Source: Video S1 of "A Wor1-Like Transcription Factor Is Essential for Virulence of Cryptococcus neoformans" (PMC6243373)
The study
The authors delete RCV1, a gene for a predicted Gti1/Pac2-family transcription factor, in the yeast Cryptococcus neoformans (strain H99) and compare wild type, the deletion mutant (rcv1Δ) and a reconstituted strain (rcv1 + RCV1).

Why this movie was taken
It is one of three time-lapse movies (Videos S1–S3) of cell division. Cells were seeded at about 1,000 per well of a 96-well plate in 100 µL of CO2-independent medium, which induces capsule, and kept at 37°C. Single panel, transmitted bright field (grey), 10X objective, no fluorescent marker. The methods give one picture every 30 min over 48 h; the file has more distinct frames than this predicts, so the interval per frame is uncertain. No clock or scale bar is visible in the two frames checked. The strain is not labelled; it is probably wild-type H99, but this is unsure. The black side bars and green edge line are not part of the specimen.

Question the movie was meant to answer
How do cells of this strain divide, and where are mother and daughter cells relative to each other over time?

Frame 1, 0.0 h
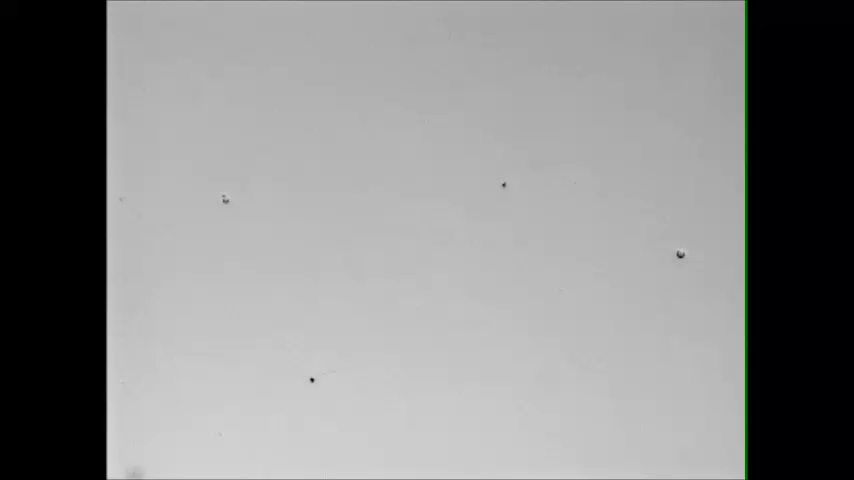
Cryptococcus neoformans grows as a round, encapsulated yeast that multiplies by budding: the mother directs new wall and membrane to one site, the bud swells there, a nucleus moves in, and a septum closes the neck before wall-digesting enzymes release the daughter. Outside the wall lies a capsule, mostly the polysaccharide glucuronoxylomannan, which in other work enlarges in host-like media such as this one at 37°C. A new bud has to emerge through that coat, and whether its daughter then leaves or stays beside the mother depends on septum and wall separation, and perhaps on how the capsules hold or space the cells. The movie follows this geometry over successive divisions, as a comparison for cells lacking the predicted transcription factor Rcv1; this strain is probably wild type.

At the start the population is only a few isolated founders, so any later cluster can probably be traced to one of them. The founder in the close-up has a smaller body pressed against it, most likely a bud, so this cell was probably already dividing when seeded; a just-separated daughter would look the same, because the neck is not resolved. The founder on the far side shows no clear bud. The two smaller, denser specks may be debris rather than yeast. Capsule is not distinguishable here, since it is nearly transparent in bright field.

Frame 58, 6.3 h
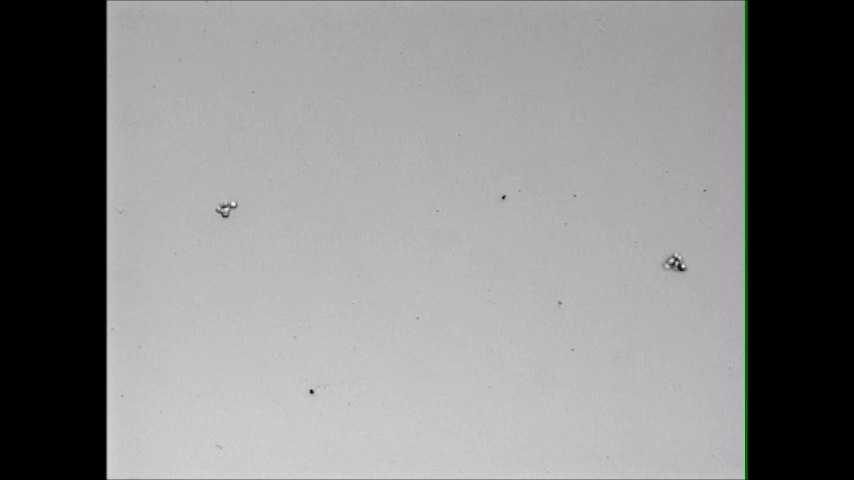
Both founders are now proliferating by budding, and their progeny stay together as two separate microcolonies. The founder that was unbudded at the start put out a small bud within about the first hour. That bud enlarged against its mother, and by 3 to 4 h the group held three or four bodies; it now has about seven, counting buds. The other founder's small companion grew to nearly its size, supporting the earlier reading of a bud; a third body appeared by about 2 h, and that group has about five or six. The added bodies suggest that daughters soon bud too. The pace differs: going from one to seven bodies means a doubling in a little over 2 h, going from two to five or six takes about 4 h, if the timing is right. With so few cells, the stage each founder had reached at seeding could account for that.

In the larger group, a spread arrangement at about 5 h became a compact triangle by 6.3 h. Its cells therefore probably shift after budding, held loosely by contact or capsule rather than by rigid necks, though incomplete separation of some pairs cannot be excluded. The two dense specks have not multiplied, consistent with debris.

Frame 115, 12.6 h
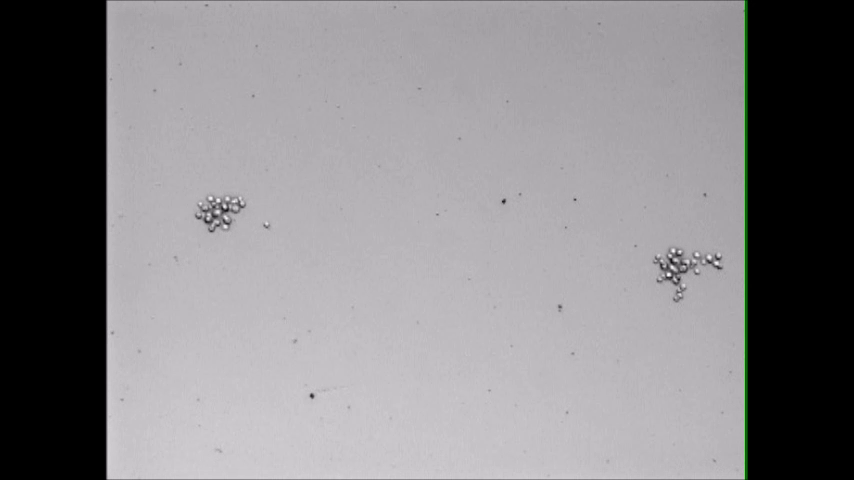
Both microcolonies keep multiplying by budding, without any obvious pause. From about five or six and seven bodies they reach roughly 20 and 30, buds included, about two doublings in 6 h. The doubling time is therefore near 3 h in both, if the timing is right. Small bodies among full-sized cells suggest budding continues throughout each group, so daughters are probably entering the cycle as well as founders.

Mother and daughter positions are not fixed. The larger group opens from its triangle into a branched cluster, then a near-line at 8.4 h, packs together by about 10 h and spreads into arms by 12.6 h. At about 9.3 h two joined bodies come off the end of that line. They swing round the colony over the next hour and lie beyond its other side by 10.3 h; by 11 h they are gone from there, perhaps out of the field. At 11.4 h a single cell appears just off the other, more compact colony and moves away from it, probably a released daughter. Cells can therefore leave within half a day, which strengthens the case for complete septum separation in at least some of them. Since this yeast is non-motile, budding pressure and fluid drift probably move loosely held cells; capsule may space them, but remains unresolved.

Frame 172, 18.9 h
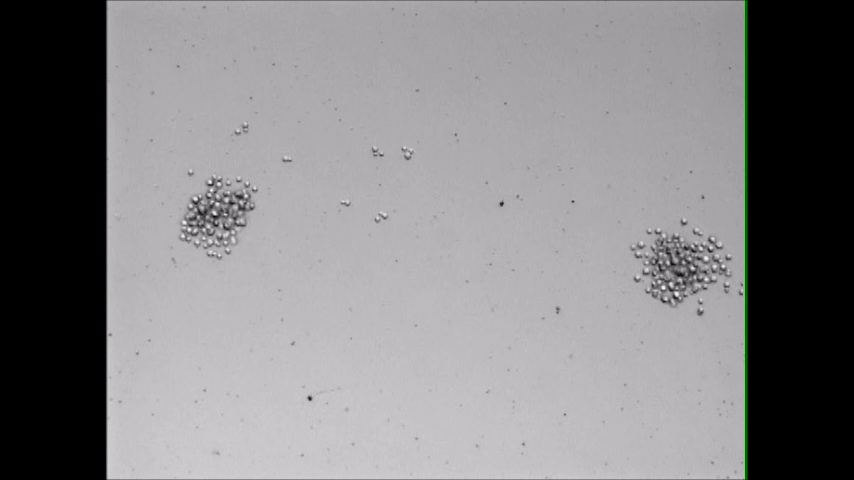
Budding continues at much the same pace: the smaller colony goes from about 20 to roughly 80 bodies and the larger from about 30 to a little over 100, so doubling takes a little over 3 h, if the timing is right. Nothing yet suggests nutrient limitation. The larger colony's arms fill in, and by 16.8 h it is a rounded mound. Both centres darken, probably because daughters are pushed above their neighbours and cells overlap, making these counts minimums.

Separation can now be followed in one lineage. The lone cell beside the smaller colony carries a bud by 12.9 h, so a detached cell stays in cycle. The bud enlarges while the pair tumbles and drifts; a slight gap shows by 15.3 h, and by 15.6 h mother and daughter lie about two cell widths apart. The mother is already budding again by 15.9 h. This is the clearest evidence yet that a septum is fully split, about 2.7 h after the bud appeared. More singles and pairs then appear farther out, and by 18.9 h about six small groups of two to four bodies lie apart. They shift between frames while the main colonies stay put, which fits fluid drift. Most progeny nevertheless remain beside their relatives. Capsule remains unresolved.

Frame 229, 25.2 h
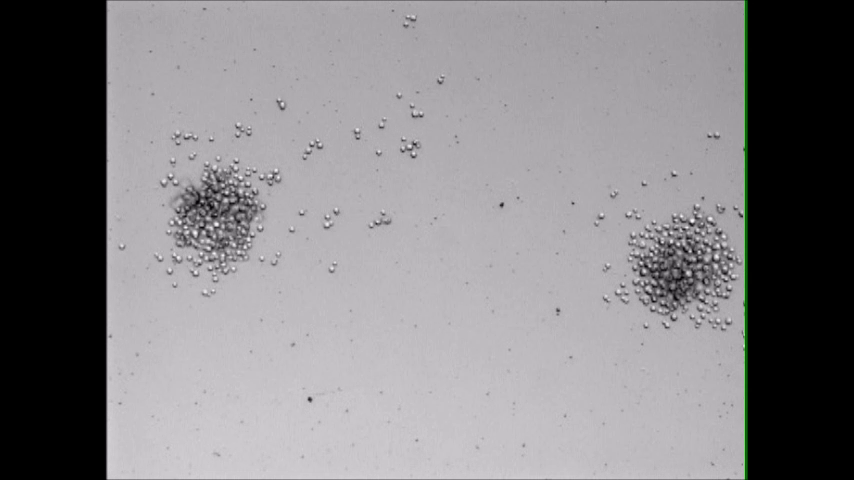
Budding continues both inside the colonies and in released cells. The smaller colony rises from about 80 bodies to at least 170, and the larger to at least 190. Overlap makes these minimums, so slower division cannot be separated from hidden cells. From about 20 h, blurred bodies sit over one edge of the smaller colony, supporting the view that crowded daughters are pushed above their neighbours, out of focus.

Released groups rise from about six to roughly 20, and most stay at two to six bodies. One group near the smaller colony shows three bodies by 22.7 h, four by about 24 h and five by 25.2 h while holding its place, so growth after settling is visible directly. Beside it, another pair also holds its place from 21 to 25.2 h: its small bud swells to nearly the mother's size over about 3 h, yet the two stay in contact. Growth of a bud and its departure are therefore separate steps, and cycles are not synchronous. This refines the earlier drift idea: some groups settle for hours while others move. Released daughters probably seed new groups, alongside cells freshly shed from the colonies. Capsule remains unresolved.

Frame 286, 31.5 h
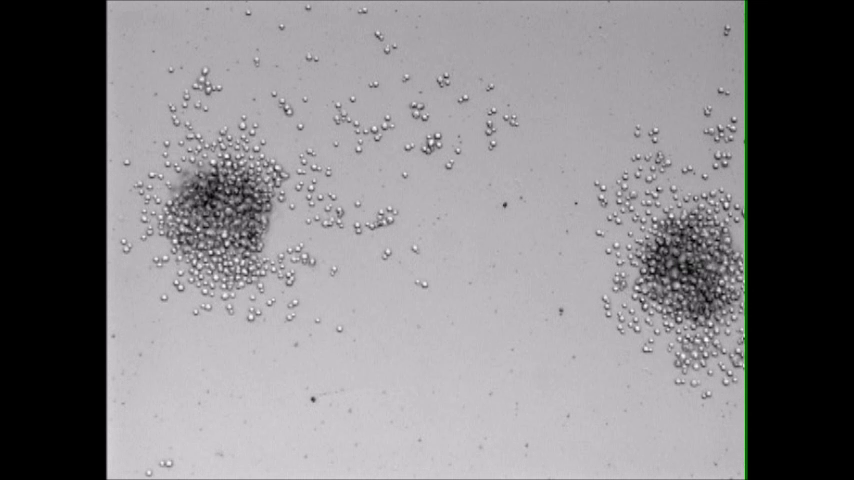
Budding keeps adding cells faster than the packed mounds can hold them, so both colonies thicken and shed many more progeny. Their dark centres widen, and cells lying outside the area the mounds held at 25 h rise from about 90 to about 400. Overlap now defeats colony counts.

Beside the larger colony, a sparse fringe of cells becomes a crowded clump of roughly 20 between one picture and the next at about 29.5 h; the clump keeps its place for an hour, then spreads into a looser group by 31.5 h. Budding cannot add that many cells so fast, so cells probably slid off the mound and settled. Weak adhesion and completed septum separation would allow this.

One settled group near the smaller colony stays in place and grows from five bodies to about nine or ten, while one cell seems to leave it in the last half hour. At a 3 h doubling it should have quadrupled, so division may be slowing or daughters leaving. Three bodies appear within the last hour at the edge of a distant empty area, so they drifted in from outside the field; ancestry can no longer be assumed for every loose cell.

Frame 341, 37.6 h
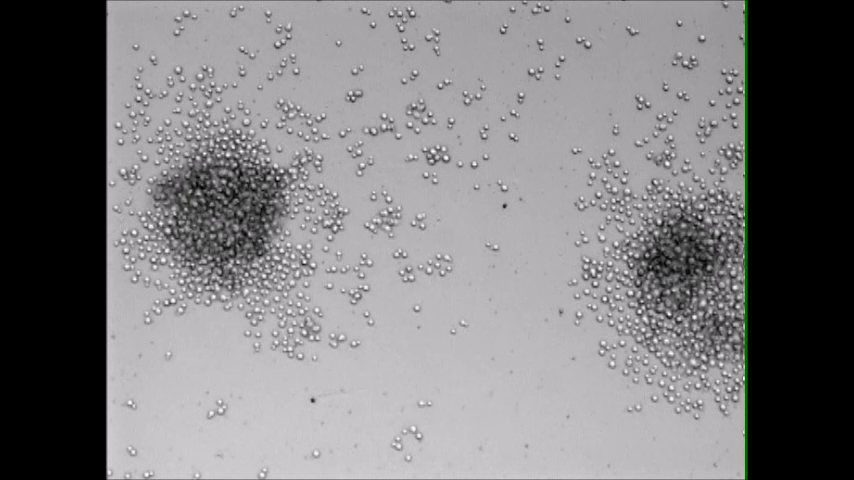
Budding continues, but the colonies now expand largely by spreading their progeny outward. Broad aprons of single cells and pairs surround both mounds, and cells outside the mounds' area at 25 h rise from about 400 to about 1,000. The colony of the initially budded founder, the smaller one so far, has by now the wider dark mound, though the other is cut off by the field edge. Beside it, a sparse scatter becomes a patch of several dozen cells by 34.5 h, then joins the apron. Division alone is probably too slow for this, so cells probably slid off the mound. In the other colony, the darkest core shrinks by about a fifth between 34 and 36 h while its apron thickens, then regains its size by 37.5 h. Stacked cells therefore probably slump outward and are replaced, rather than being lost.

One settled group between the colonies only roughly doubles in six hours, so slower division remains possible, though departures would look the same. Away from the colonies, a group enters from outside the field after 33.5 h and drifts inward. It gains small buds on the way and opens from a tight cluster into about seven spaced bodies, one cell having left it at about 36 h. This confirms immigration and shows relatives separating without crowding. Capsule could help space them, but is still unresolved.

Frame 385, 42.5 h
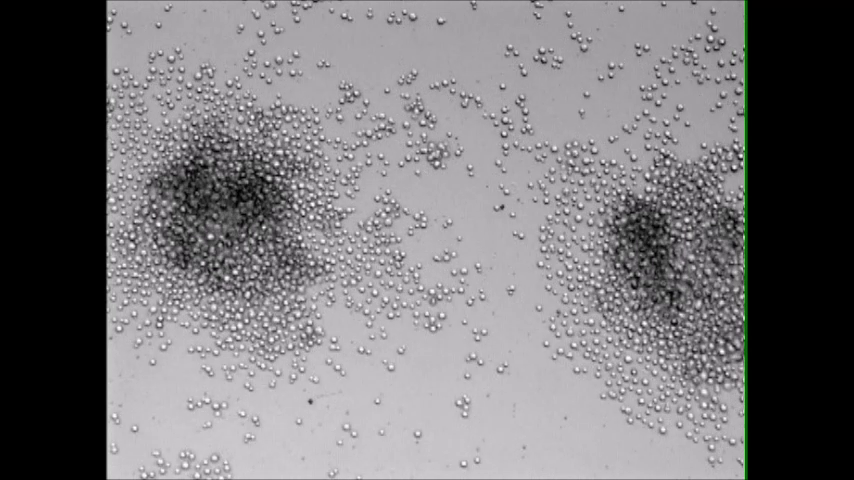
The colonies are still gaining cells, but the clearest change is stacked progeny spreading from the mounds into broad, thin layers. The compact core of the initially budded founder's colony bulges on the side facing its neighbour by 39.3 h, then breaks into dark patches around a paler centre, while its apron lies along the field edge. The other colony's round core narrows into a ridge after 40 h, with a second dense area beside it, so the piles are being rearranged rather than simply flattened. Crowding from new buds, gravity and fluid drift probably act together on weakly attached cells.

Many apron cells sit at fairly even gaps, as unseen capsules might impose, although loose settling could do the same. The settled group between the colonies gains only a few bodies in 5 h, again suggesting slower division or departures. The drifting group comes apart: by 38.8 h it is two sets of three or four bodies, and by 40.2 h these lie several cell widths apart. One set then divides again into pairs, while the other stays tight and reaches about five bodies, with relatives about six cell widths away at 42.5 h. Small groups thus divide into smaller ones as they drift, each still budding. Another cluster gathers at the field margin, too quickly for budding alone, so immigration probably contributes.

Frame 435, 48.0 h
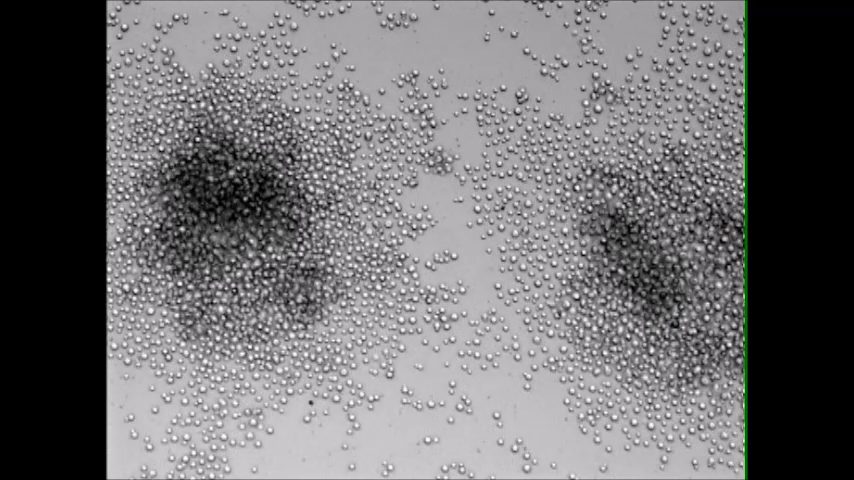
Budding is still adding cells at the end of the movie, and the progeny keep both widening the layers and rebuilding the piles. The broken core of the initially budded founder's colony fills in again by about 44 h and goes on widening and darkening beside a paler zone until 48 h, so the thinning seen earlier was not a one-way collapse. The other colony's ridge broadens while its surroundings fill in. Between them, the aprons advance gradually until only a narrow, irregular corridor remains. Small bodies beside full-sized cells suggest continuing buds, but overlap and traffic across the field edges prevent a division rate.

As they crowd, many apron cells still keep gaps instead of packing wall to wall. This fits capsule spacing, though no capsule is resolved. One clump in the corridor keeps its place but not its shape: it loosens into an open arc at 44 to 45 h and regathers by about 47 h, going from about 13 to about 17 visible bodies. Its cells can shift past one another, so weak adhesion with slowed division or departures fits better than a rigid chain of unseparated cells. Overall, most daughters probably separate fully, stay near relatives for a while, then are displaced passively.

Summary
*Cryptococcus neoformans* multiplies by budding: a mother builds a daughter at one wall site, a septum closes the neck, and wall digestion can free the pair. Two founders, one probably already budded at 0 h, gave about 20 and 30 bodies by 12.6 h, with doubling near 3 h if the timing is right. The file holds 145 separate pictures, which fill 48 h at 20 min each; at the stated 30 min they would span 72 h and the doubling would be about 4.5 h. Daughters probably budded too. Release began early: two joined bodies left one colony at 9.3 h and a single cell left the other by 11.4 h. That cell was budding by 12.9 h, and its daughter lay clear of it by 15.6 h. By 25.2 h the crowded daughters formed mounds while small groups settled outside. From about 29.5 h, mounds shed cells faster than budding could supply them; by 37.6 h broad aprons surrounded both, and immigrants had arrived. At 48 h the aprons nearly met while the piles had rearranged. The initially budded founder's colony was the smaller early but had the wider dark mound from about 35 h. The other colony is cut off by the field edge, so this does not show faster growth.

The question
The movie answers this partly. These cells divide by budding, and most progeny first stay beside relatives. Frames from 0 to 6.3 h show bodies growing against their mothers; those from 8.4 to 12.6 h show relatives shifting and some leaving. The released cell followed from 11.4 to 15.9 h shows one whole sequence: bud, growth, separation to about two cell widths, and a new bud on the mother. The drifting group at 36–42 h shows relatives parting away from any crowd. Later aprons (37.6 and 48.0 h) show many cells separated by gaps. Daughters therefore probably separate fully in most cases, then move passively. Septa, necks and capsule are unresolved, so separation is otherwise inferred. Overlap and immigration hide most lineages after about 25 h. This movie alone cannot show what Rcv1 does. Of its two companions, Video S3 also spreads into layers of loose cells, while in Video S2 the cells stay in dense, ragged clumps and shed very few. If Video S2 is the deletion mutant, as seems likely, release of daughters is what fails; the strains are not labelled, so this is a guess.

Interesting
First, at 25.2 h, released cells lie mostly on one side of the initially budded founder's colony and toward its neighbour. From 16 to 31 h the loose cells that move drift on average that way, by roughly half to one cell width per picture, while debris on the floor keeps its place; later immigrants follow the same course. Non-motile cells may follow a convection current or tilt, and in other work capsule lowers cell density and slows settling (PMC6222054). I am fairly sure of the bias, less of the cause; rotating the plate and tracking inert beads would test it.

Second, apron cells keep fairly regular gaps even when crowded at 48 h. Capsules could act as spacers, though loose settling is possible. Confidence is low to moderate. India ink or anti-glucuronoxylomannan staining, with an acapsular *cap59Δ* strain, could test this by comparing gaps with capsule width.

Third, one corridor clump persists and gains few bodies while surrounding cells spread, yet it opens into an arc at 44 to 45 h and closes again. It may contain adhesive or slowly dividing cells, or exchange members with its surroundings; a rigid chain of unseparated cells is less likely. I am fairly sure it persists late in the movie, but unsure why. Higher-magnification tracking with calcofluor and viability staining would separate these possibilities.

